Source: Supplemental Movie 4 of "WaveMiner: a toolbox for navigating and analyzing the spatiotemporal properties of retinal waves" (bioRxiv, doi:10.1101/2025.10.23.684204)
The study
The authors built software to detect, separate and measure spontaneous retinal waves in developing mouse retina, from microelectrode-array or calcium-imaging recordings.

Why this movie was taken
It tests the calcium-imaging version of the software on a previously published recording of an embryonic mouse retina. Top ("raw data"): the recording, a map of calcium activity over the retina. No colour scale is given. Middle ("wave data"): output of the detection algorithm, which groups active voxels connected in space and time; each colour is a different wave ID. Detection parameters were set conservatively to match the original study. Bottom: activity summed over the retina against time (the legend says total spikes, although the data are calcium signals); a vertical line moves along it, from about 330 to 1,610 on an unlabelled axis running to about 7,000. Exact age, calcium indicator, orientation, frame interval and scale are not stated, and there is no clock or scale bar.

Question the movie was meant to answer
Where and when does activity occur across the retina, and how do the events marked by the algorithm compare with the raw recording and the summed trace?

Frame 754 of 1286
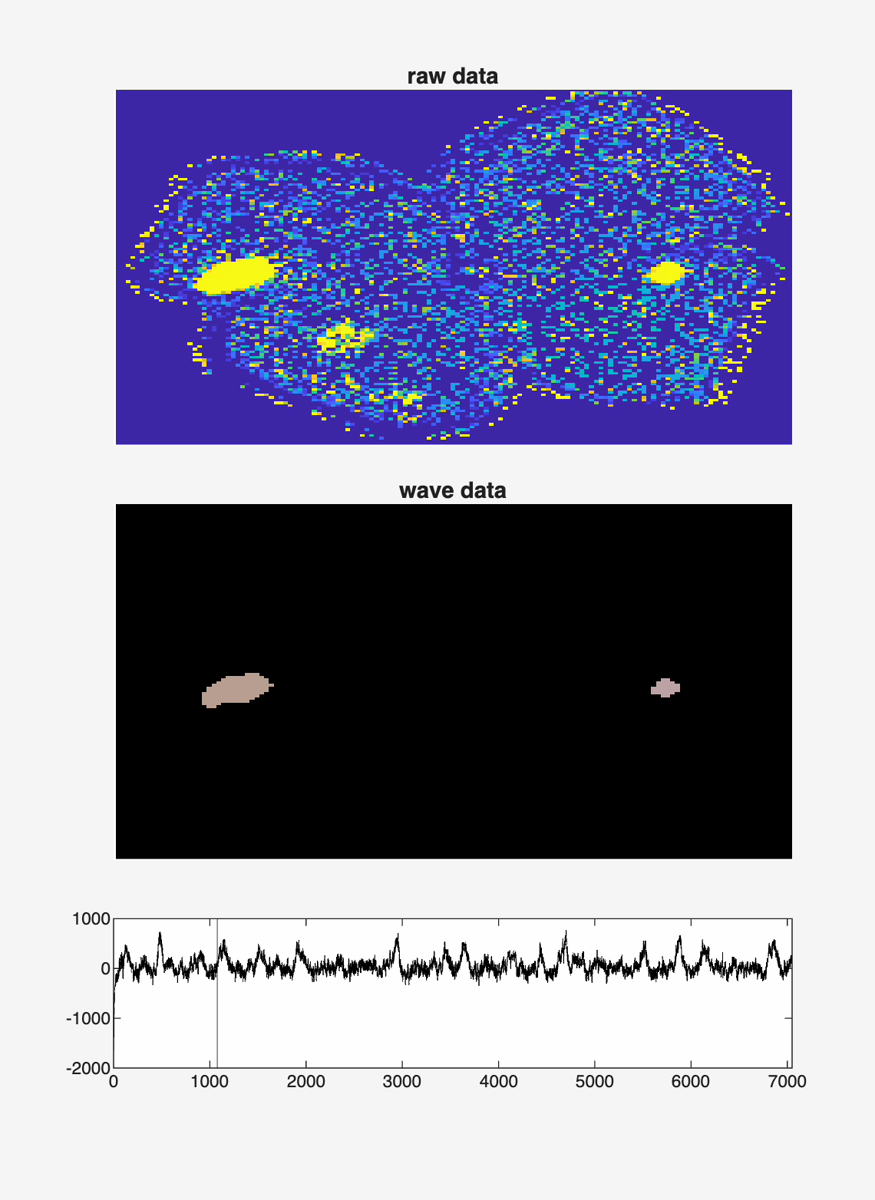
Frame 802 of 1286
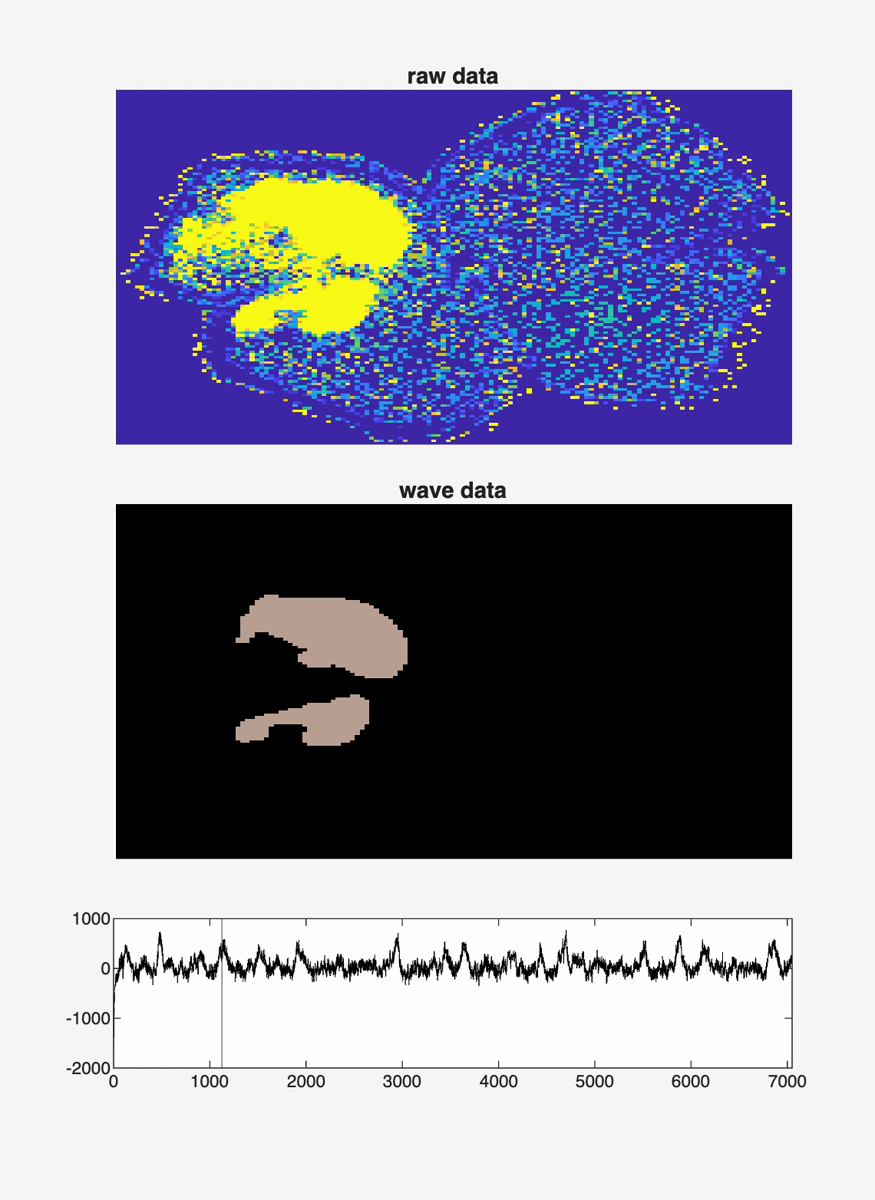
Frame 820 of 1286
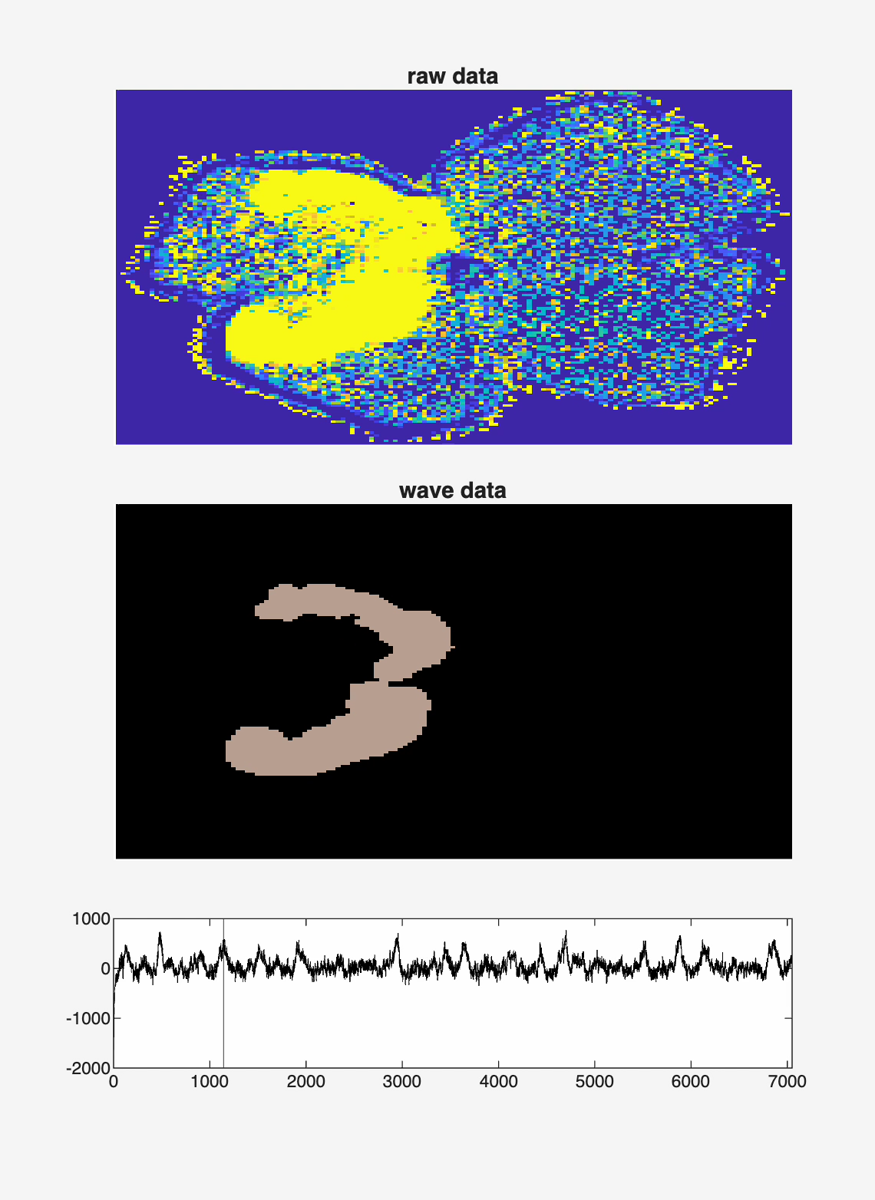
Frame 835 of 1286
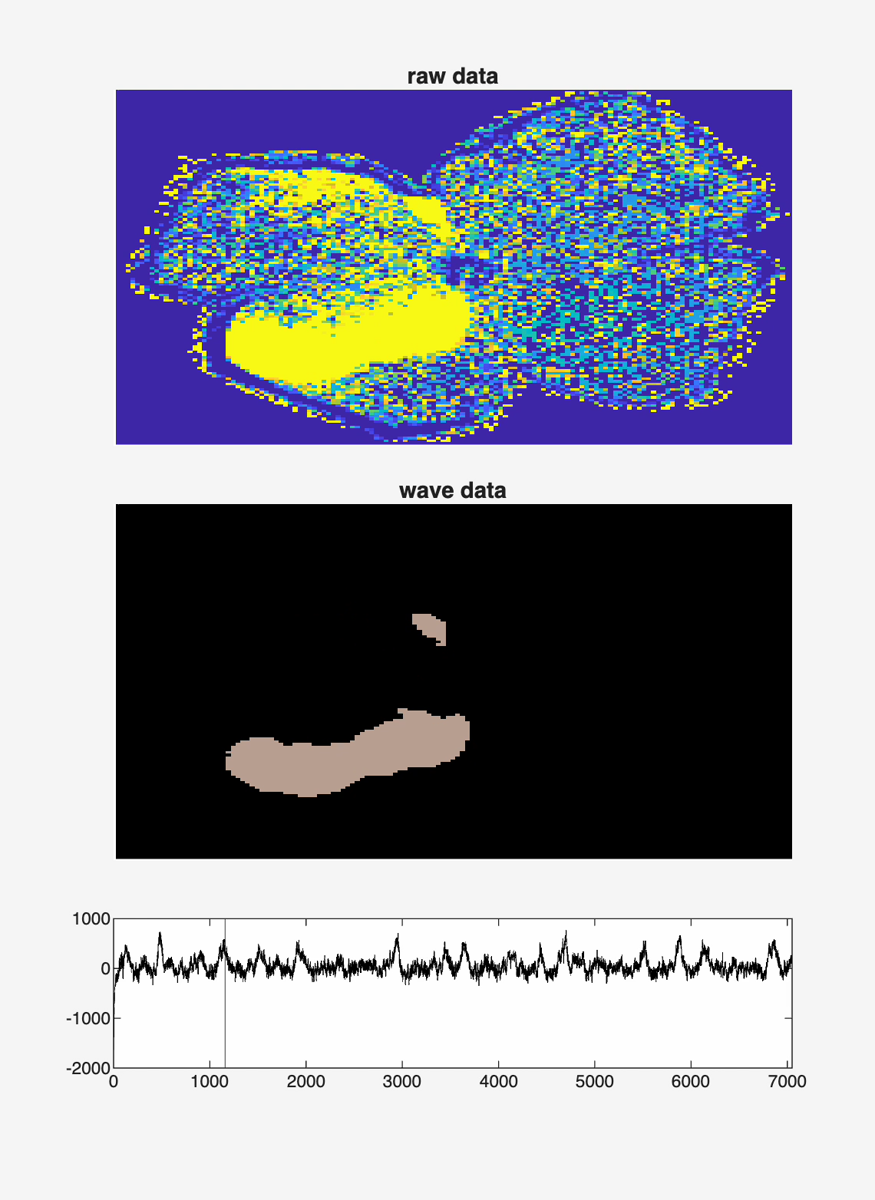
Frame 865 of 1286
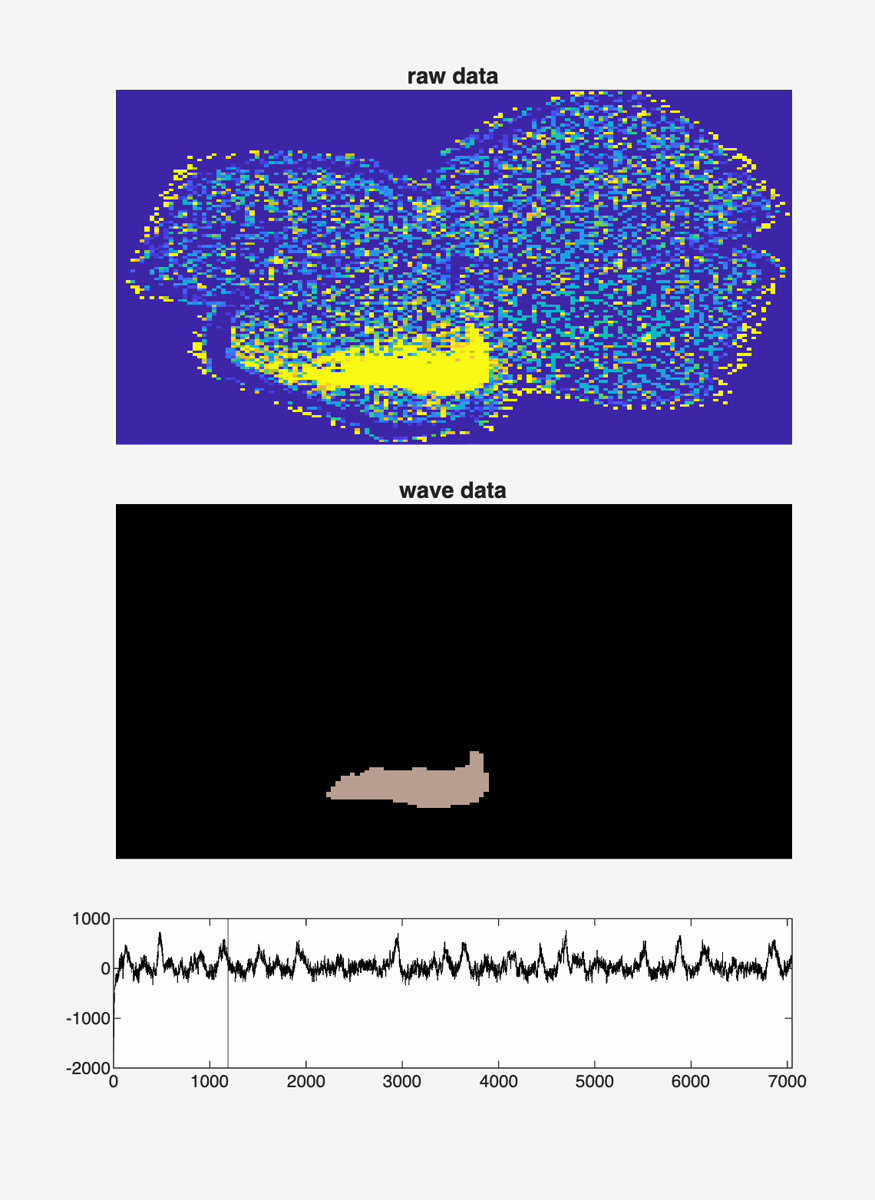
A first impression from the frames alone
A small failed event seems to leave a refractory 'shadow' that the next large wave bends around. At frame 698 a small group fires and is briefly marked in the lower left lobe. About 100 frames later (802, 808) the second large wave sends two prongs around a small unfilled pocket that partly overlaps, or directly adjoins, that spot. The first large wave filled the same tissue (136-147), so the pocket is not a permanent gap. Note 12 attributed it to slow or weakly firing cells. A local activity history is a more specific explanation: even an event too small to move the summed trace may shape the path of the next large wave. Counterevidence: the patchy unmarked cluster at 754, more central in this lobe, was covered by the wave by about 820, so recent firing does not always block. The overlap at 698/802 is judged by eye and is partial.

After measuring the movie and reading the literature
Wave splits around a weakly responding retinal spot
A wave of activity in an embryonic mouse retina briefly split around a spot beside where a small event had just fired, but both waves that crossed this spot in the movie split there, so a weakly responding patch of tissue is the likelier cause and any added effect of the recent event is unproven.

What could not be tested comes first. No wave in this movie crosses the spot without a small event beforehand, the display is saturated, and no other movie shows embryonic retina. The direct test of an event-made delay fell short: the extra lag in wave 2 over wave 1 was 2.8 frames, matched by 8.9% of shifted placements.

The event and the pocket are both real. Tissue near (33, 87) fires at about frames 676-724 without spreading. About 80-100 frames later the second large wave arrives from above, stalls near row 82, passes on both sides and closes by about 811-814. At 805, 26 of 41 pocket pixels lie in the event footprint. Almost all event tissue then fires, so this is a short delay.

The proposed contrast with wave 1 fails. Both large waves that crossed here (2 of 2) left a late pocket near (36-39, 84-86). A block there spends 22.8 and 22.7 frames above threshold, against 39.8 and 36.7 around it, and has a low quiet signal. The 698 event stops at its edge. Fig. 6E has one isolated blank pixel at about that position, which I read as never joining a detected wave. A weakly responding spot therefore best explains the pocket's core. Against this, the block is not exceptional among sites in wave 1 (lowest 21%) and it is not wholly silent. Its cause is untested.

In wave 2 the pocket lies 2-3 pixels further left, over the event. Incomplete recovery would do this: lag within event tissue is larger in wave 2 at five of five thresholds. So would a change of route: wave 2 came almost straight down and wave 1 travelled down and rightward, which should place a weak spot's late zone further right in wave 1. One pair of waves cannot decide.

Of eight testable small events ending under 200 frames before a large wave, only the selected one exceeded the 95th percentile of its controls; one ending 36 frames before gave -0.4 frames. Wave 1's own precursor (frames 1-34) was half crossed without a stall.

Refractory tissue shaping later waves is established in stage 2 models (PMC4256014; PMC2098868), and a stage 1 model includes refractoriness (PMC6508742). The original study (PMC9988258) describes both event types but, in passages read, not this link. The result is mostly ordinary.

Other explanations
1. PARTLY RECOVERED EVENT TISSUE adds delay. About 0.25. The decisive test came out short: the event's extra lag in wave 2 over wave 1 was 2.8 frames, and 8.9% of 2,537 overlapping shifted placements did as well.
For: lag 3.8 against 0.9 frames (harmonic fill); larger in wave 2 at 5 of 5 thresholds; time above threshold 49.5 to 39.8 in event pixels, 39.8 to 36.7 in the ring; 97th percentile of shifted placements within wave 2.
Against: another surround gives 6.1 against 4.5. Of 8 testable small events ending under 200 frames before a large wave, only this selected one exceeded the 95th percentile of its shifted placements; ranks 0.06-0.97, mean about 0.65. The one at (47, 92), only about 36 frames before, gave -0.4 frames.

2. DIFFERENT ROUTE shifts the pocket. About 0.6 as the reason for the shift. Now measured: wave 2 crossed almost straight down (3-12 degrees off), wave 1 down and rightward (23-38 degrees). A weak spot's late zone should then lie further right in wave 1, as seen. Not simulated; one pair of waves.

3. WAVE 1 HAD ITS OWN PRECURSOR, so there is no clean no-event control. An unmarked 36 px event at (37, 81), frames 1-34, preceded it by about 75-100 frames. This leaves history possible in both waves. But its upper half was crossed at about 103-109 without a stall, it held 3 of 33 pocket pixels, and its lag ranked 0.87.

4. DISPLAY, THRESHOLD OR BASELINE SUBTRACTION. The map saturates and weak cells cross late. The lag persists at thresholds 0.4-0.85, but a post-event baseline shift cannot be excluded; I found no description of the calcium preprocessing.

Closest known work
Nearest: PMC9988258 (opened in parts; source of the recording). Same tissue; large waves and small non-propagating events at E16-18; intervals peak near 80 s; 10 Hz. The passages read do not test whether a small event delays a later wave.

PMC4256014 (opened in parts): stage 2 wave boundaries set by tissue still refractory from previous activity. Same principle; cholinergic model, whole waves rather than small embryonic events.

PMC2098868 (opened in parts): refractoriness depends on input; cells firing outside a wave gain a smaller threshold increase. Would predict only weak shadows from small events.

PMC6508742 (opened in parts): stage 1 gap-junction model with about 14 s refractory period. The gap here is about 8-11 s if the recording is 10 Hz (inferred).

Left as new: only a possible, unproven small delay after a non-propagating embryonic event (1 event, 1 wave).

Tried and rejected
Pocket wholly made by the event: rejected, 2 of 2 waves have one. Fixed spot as sole cause: not enough, since the pocket shifts. Wave 1 as a clean no-event control: rejected after finding the frame 1-34 precursor. General rule that recent small events delay waves: 8 testable events, mixed ranks, not convincing. Event-specific extra lag: 8.9% of placements match it. P as an exceptional site in every wave: not so in wave 1. Placements overlap, so all ranks are descriptive. Wave-4 values had poor surround fits (SD 12 in the one listed case) and were not used. The component table in a check was mis-indexed and redone in a check. Could not be run: unthresholded traces, the full recording, other embryonic retinas. Only openly licensed papers were searched.

